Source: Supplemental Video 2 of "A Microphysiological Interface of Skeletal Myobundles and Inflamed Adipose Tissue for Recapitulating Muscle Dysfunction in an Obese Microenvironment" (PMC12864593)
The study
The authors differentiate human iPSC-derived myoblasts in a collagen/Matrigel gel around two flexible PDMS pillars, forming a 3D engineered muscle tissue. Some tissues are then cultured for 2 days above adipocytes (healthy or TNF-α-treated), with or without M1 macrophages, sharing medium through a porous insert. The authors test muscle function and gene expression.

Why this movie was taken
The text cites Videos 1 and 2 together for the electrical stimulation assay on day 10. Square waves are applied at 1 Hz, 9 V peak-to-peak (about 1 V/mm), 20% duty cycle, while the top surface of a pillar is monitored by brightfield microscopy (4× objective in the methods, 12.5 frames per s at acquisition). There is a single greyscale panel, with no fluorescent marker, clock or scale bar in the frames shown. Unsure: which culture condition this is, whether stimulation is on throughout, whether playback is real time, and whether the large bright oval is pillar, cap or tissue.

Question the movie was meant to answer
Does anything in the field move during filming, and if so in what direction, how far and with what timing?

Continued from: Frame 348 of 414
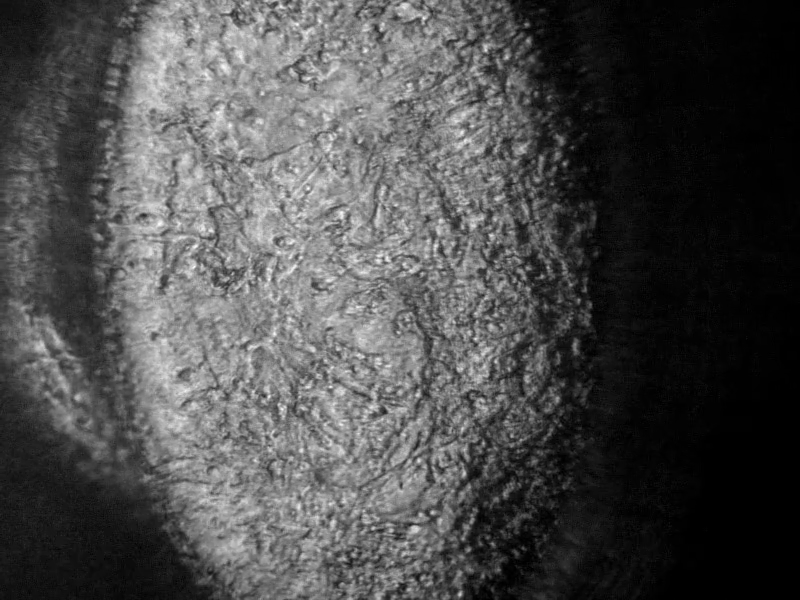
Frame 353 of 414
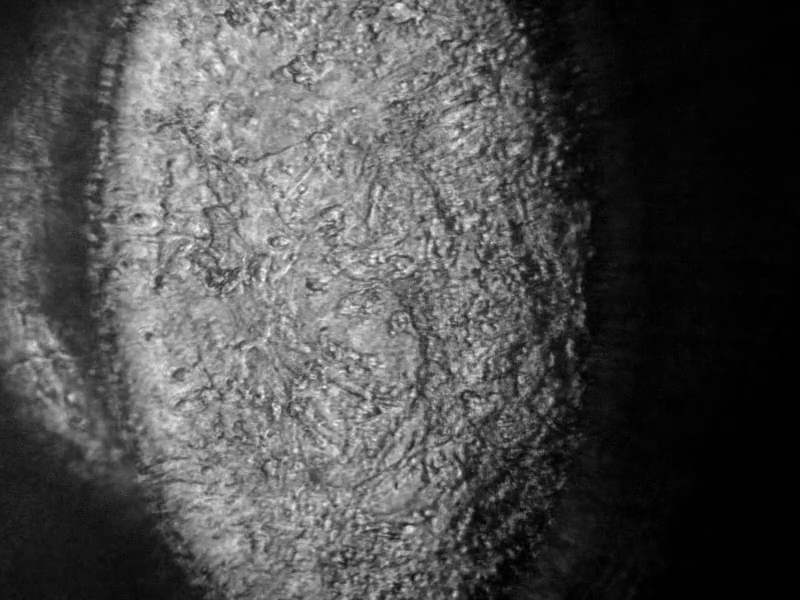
The pillar-tissue unit reverses from its slow unloading and starts a fifth movement toward the flank band, about when the roughly 70-frame spacing predicted. The surface features and both oval margins shift together by a little over 1% of the oval's width, without changing their spacing. If myotubes drive this, a new round of calcium release is probably engaging enough of them to overcome the PDMS recoil. The third and fourth strokes also opened with a small step, so a larger lurch may follow, but none has appeared yet.

Onsets this regular strengthen the case for a paced response and make irregular contraction or hand movement less likely. If each acquired 12.5-per-second image is held for about five frames, the spacing is 14 to 15 images, or 1.1 to 1.2 seconds, close to the 1 Hz period. The flank band moves about as far as the surface and its streaks change focus, so rhythmic displacement of the whole tissue isn't excluded.

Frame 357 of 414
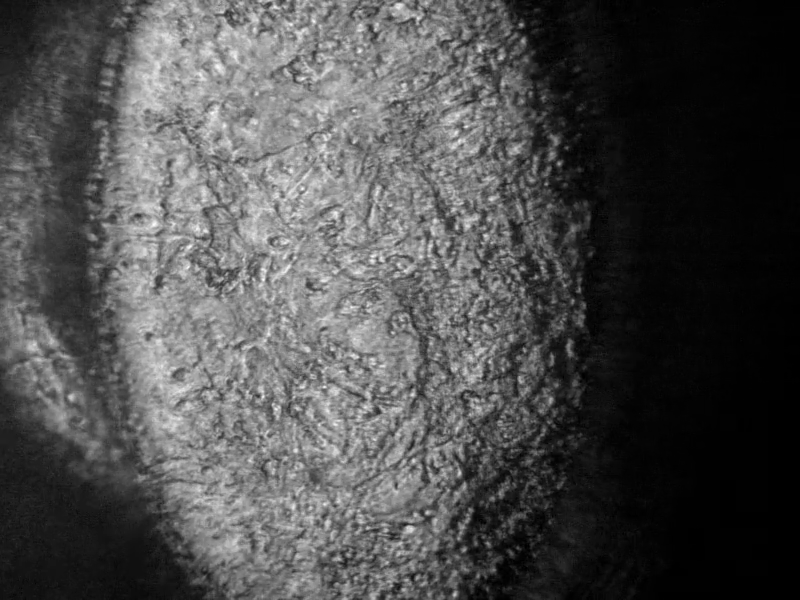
The pillar-tissue unit shows no new position: the surface features, both oval margins and the flank band all keep their place and focus, so the fifth movement has neither grown nor recoiled. The third and fourth strokes also paused after their small opening step, for about four or five frames, and then lurched.

A living tissue would hardly stop at the same point of each stroke for the same time, and the fine detail is unchanged, so this is almost certainly one acquired image shown repeatedly. The small step and any lurch that follows would be successive images about 0.08 seconds apart. They would sample the early rise of a twitch, when calcium has just begun to engage cross-bridges, and then its steep phase. A lurch within the next frame or two would support this, but wouldn't by itself exclude rhythmic displacement of the whole tissue.

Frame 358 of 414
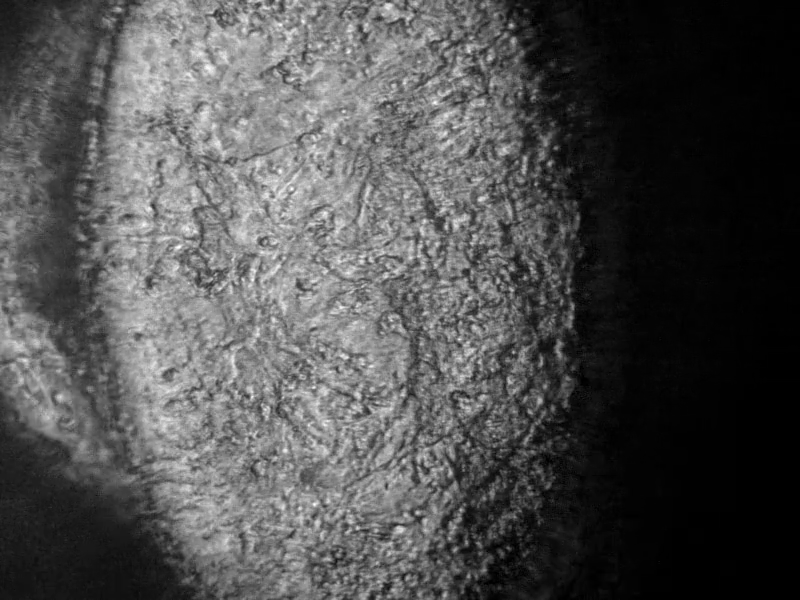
The pillar-tissue unit lurches toward the flank band, so the fifth stroke follows the step, pause and jump of the third and fourth. The surface features and both oval margins move together by about 2% of the oval's width in one frame, right after the hold. This is what the repeated-image reading predicted. With each image held for four or five frames, the jump spans roughly 0.08 seconds and the 70-frame rhythm about 1.2 seconds. It then fits the steep phase of a twitch paced near 1 Hz, as calcium-activated cross-bridges load the PDMS.

This jump is slightly smaller than the third and fourth (each about 3%). Fatigue or weaker recruitment is possible, but so is sampling the rise at a different moment.

The leading surface softens while the trailing margin and flank band sharpen, so tilt is plausible. But the band moves about as far as the surface, leaving displacement of the whole tissue possible.

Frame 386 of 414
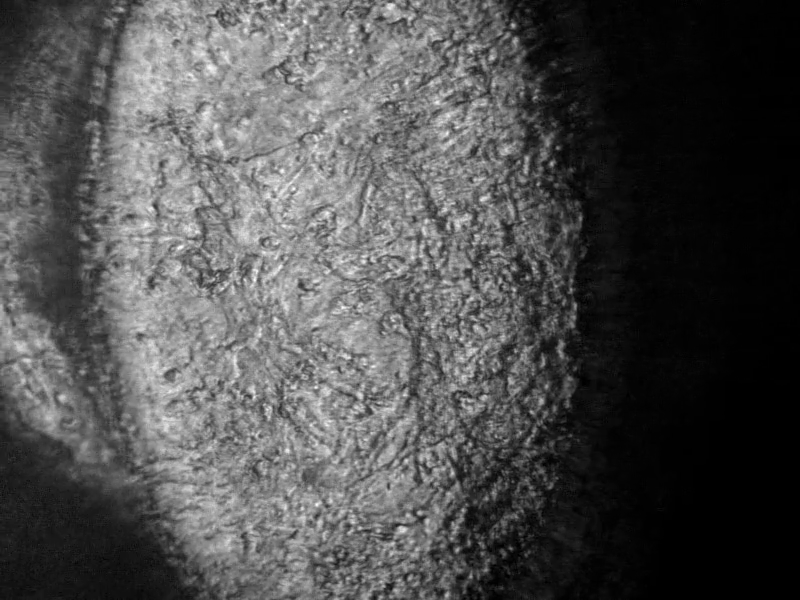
The pillar-tissue unit creeps a little farther toward the flank band, rounds its peak and then begins to unload, as a myotube twitch would when cross-bridges keep holding force until calcium is cleared. The surface features advance between 1 and 2% of the oval's width to a peak at frames 367 to 371. They ease back slowly from the next image, then return by frame 386 to about their frame 358 position. On the repeated-image reading, the unit stays close to its peak for roughly 0.3 seconds in a cycle of about 1.2 seconds, plausible for slow, immature human muscle paced near 1 Hz.

The whole stroke is about 5%, continuing a decline across all five, though the last three differ little. Falling calcium release after rest, fatigue or weaker excitation could cause this, but the frames cannot tell these apart, and the large early movements may include repositioning. The flank band again travels roughly with the surface, so rhythmic displacement of the whole tissue remains possible. Recoil is only partial so far.

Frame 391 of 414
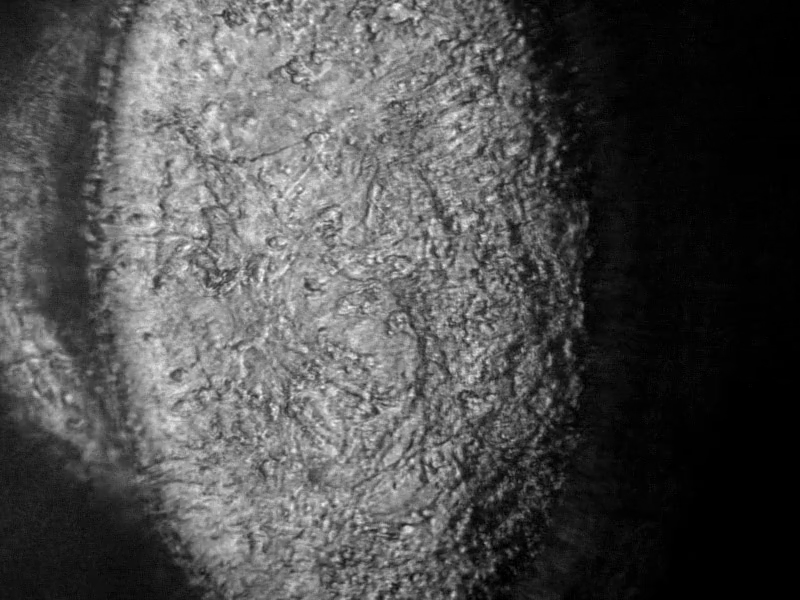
The pillar-tissue unit keeps unloading, as expected when calcium is pumped back into the sarcoplasmic reticulum of the myotubes, cross-bridges detach and the bent PDMS springs back. The surface features and both oval margins hold through frame 390, then move together by a little over 1% of the oval's width away from the flank band at frame 391. That takes the unit most of the way back to where it was before the frame 358 lurch.

The hold and step fit the repeated-image reading, so relaxation is probably continuous and only looks stepped. This step is nearly twice the last one, so recoil has clearly left the plateau, or one acquired image was skipped and two steps are seen as one.

The margin away from the band softens slightly, as in the first recoil, which would fit a pillar untilting. But the flank band moves as far as the surface, so displacement of the whole tissue remains possible.

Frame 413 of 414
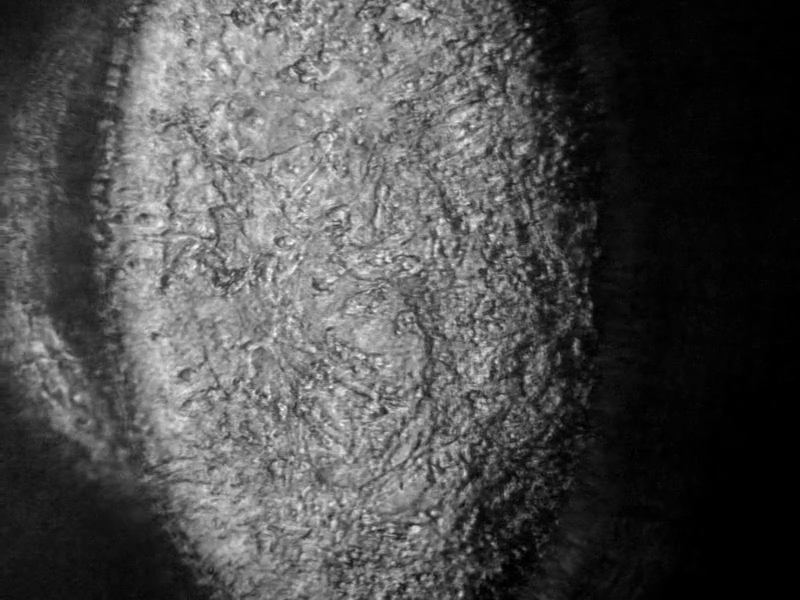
The pillar-tissue unit completes its fifth recoil, as expected when myotube force fades and the PDMS springs back. The surface features and both oval margins move away from the flank band in four shrinking steps, near frames 396, 401, 406 and 410, which together make a little under 2% of the oval's width. This slowing tail brings the unit back to where the stroke began, so little lasting contracture or drift is evident across this cycle.

A sixth stroke would be due just after the recording ends, so its absence is uninformative. On the repeated-image reading, the initial stillness covers only about one second, and it may even be a held picture, so the time at which stimulation began cannot be placed.

Across the movie, five fast pulls with slower returns best fit paced, slow twitches near 1 Hz, though the true frame timing is unconfirmed. The flank band moves about as far as the surface again, so whole-tissue displacement remains possible from this movie alone.

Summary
The engineered human muscle is anchored by flexible PDMS pillars. When its myotubes contract, they should bend a pillar, which springs back as calcium is cleared and cross-bridges detach. The pillar-tissue unit stayed still through frame 68. It then moved toward the flank band and returned five times, with onsets at frames 69, 133, 212, 279 and 353. Peaks came at frames 90-94, 143-151, 226-230, 293-297 and 367-371. Each stroke rose quickly, lingered near its peak, then returned more slowly in a smooth decay, as expected of a twitch. The whole surface moved equally, so the load probably bent the pillar rather than shortening cells on it.

The strokes are roughly 70 frames apart. New pictures arrive only every four or five frames, so a cycle holds about 14 to 15 acquired images, or 1.1 to 1.2 seconds at 12.5 images per second. Paced twitching near 1 Hz is therefore the best reading, but the match is not exact and locking to the pulses is unproven.

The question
This movie answers most of the question. Something clearly moves: compare frames 68 and 94, and the lurches at frames 217, 284 and 358. The direction is sideways, toward the flank band, then back. The partner pillar is out of view. In Supplemental Video 1, where the tissue's rounded free end is visible, a similar oval moves away from that end, toward the tissue body, while the plate behind stays still. The pale flank lies on the leading side there too, so an inward pull is likely here, by analogy only.

The largest excursion is about 21% of the oval's width (frames 90-94), the smallest about 5% (frames 367-371). Without a scale bar, no distance in micrometres follows. Each stroke peaks about 0.2 to 0.35 seconds after its onset and is halfway back about 0.3 to 0.45 seconds later, if images were taken at 12.5 per second. No stimulus marker and no fixed background are visible here, so pulse-locking is untested and a stage shift is not directly excluded. Video 1 makes a stage shift less likely as the general cause.

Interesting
1. Strokes shrink from about 21% to 13, 7, 6 and 5% of the oval's width. In Video 1 the first stroke is also nearly twice the rest, after which they level off. Declining calcium release after rest, fatigue or poorer excitation could cause this, or early repositioning here. The decline is clear, its cause uncertain. Calcium imaging with force measurement, repeated after rest, would separate these.

2. The unit does not regain its first position. It is still about 5% of the oval's width toward the flank band when the second stroke starts, about 3% before the third, and then settles near 2%. This could be residual myotube tension, slow matrix recovery or stage drift. I am sure of the offset, unsure of the cause. A fixed reference mark, a longer rest and a myosin inhibitor such as blebbistatin, if it works in this muscle, would test it.

3. Focus changes with every stroke and reverses with every return. In the last three strokes the unit looks nearly the same whenever it reaches the same displacement. That fits a pillar that tilts as it bends better than repeated manual refocusing. The first two strokes look different, so something in height or focus settled early. Confidence is moderate, because the flank band moves about as far as the surface and so gives no separate sign of bending. Side-view imaging or beads at known depths would test it.

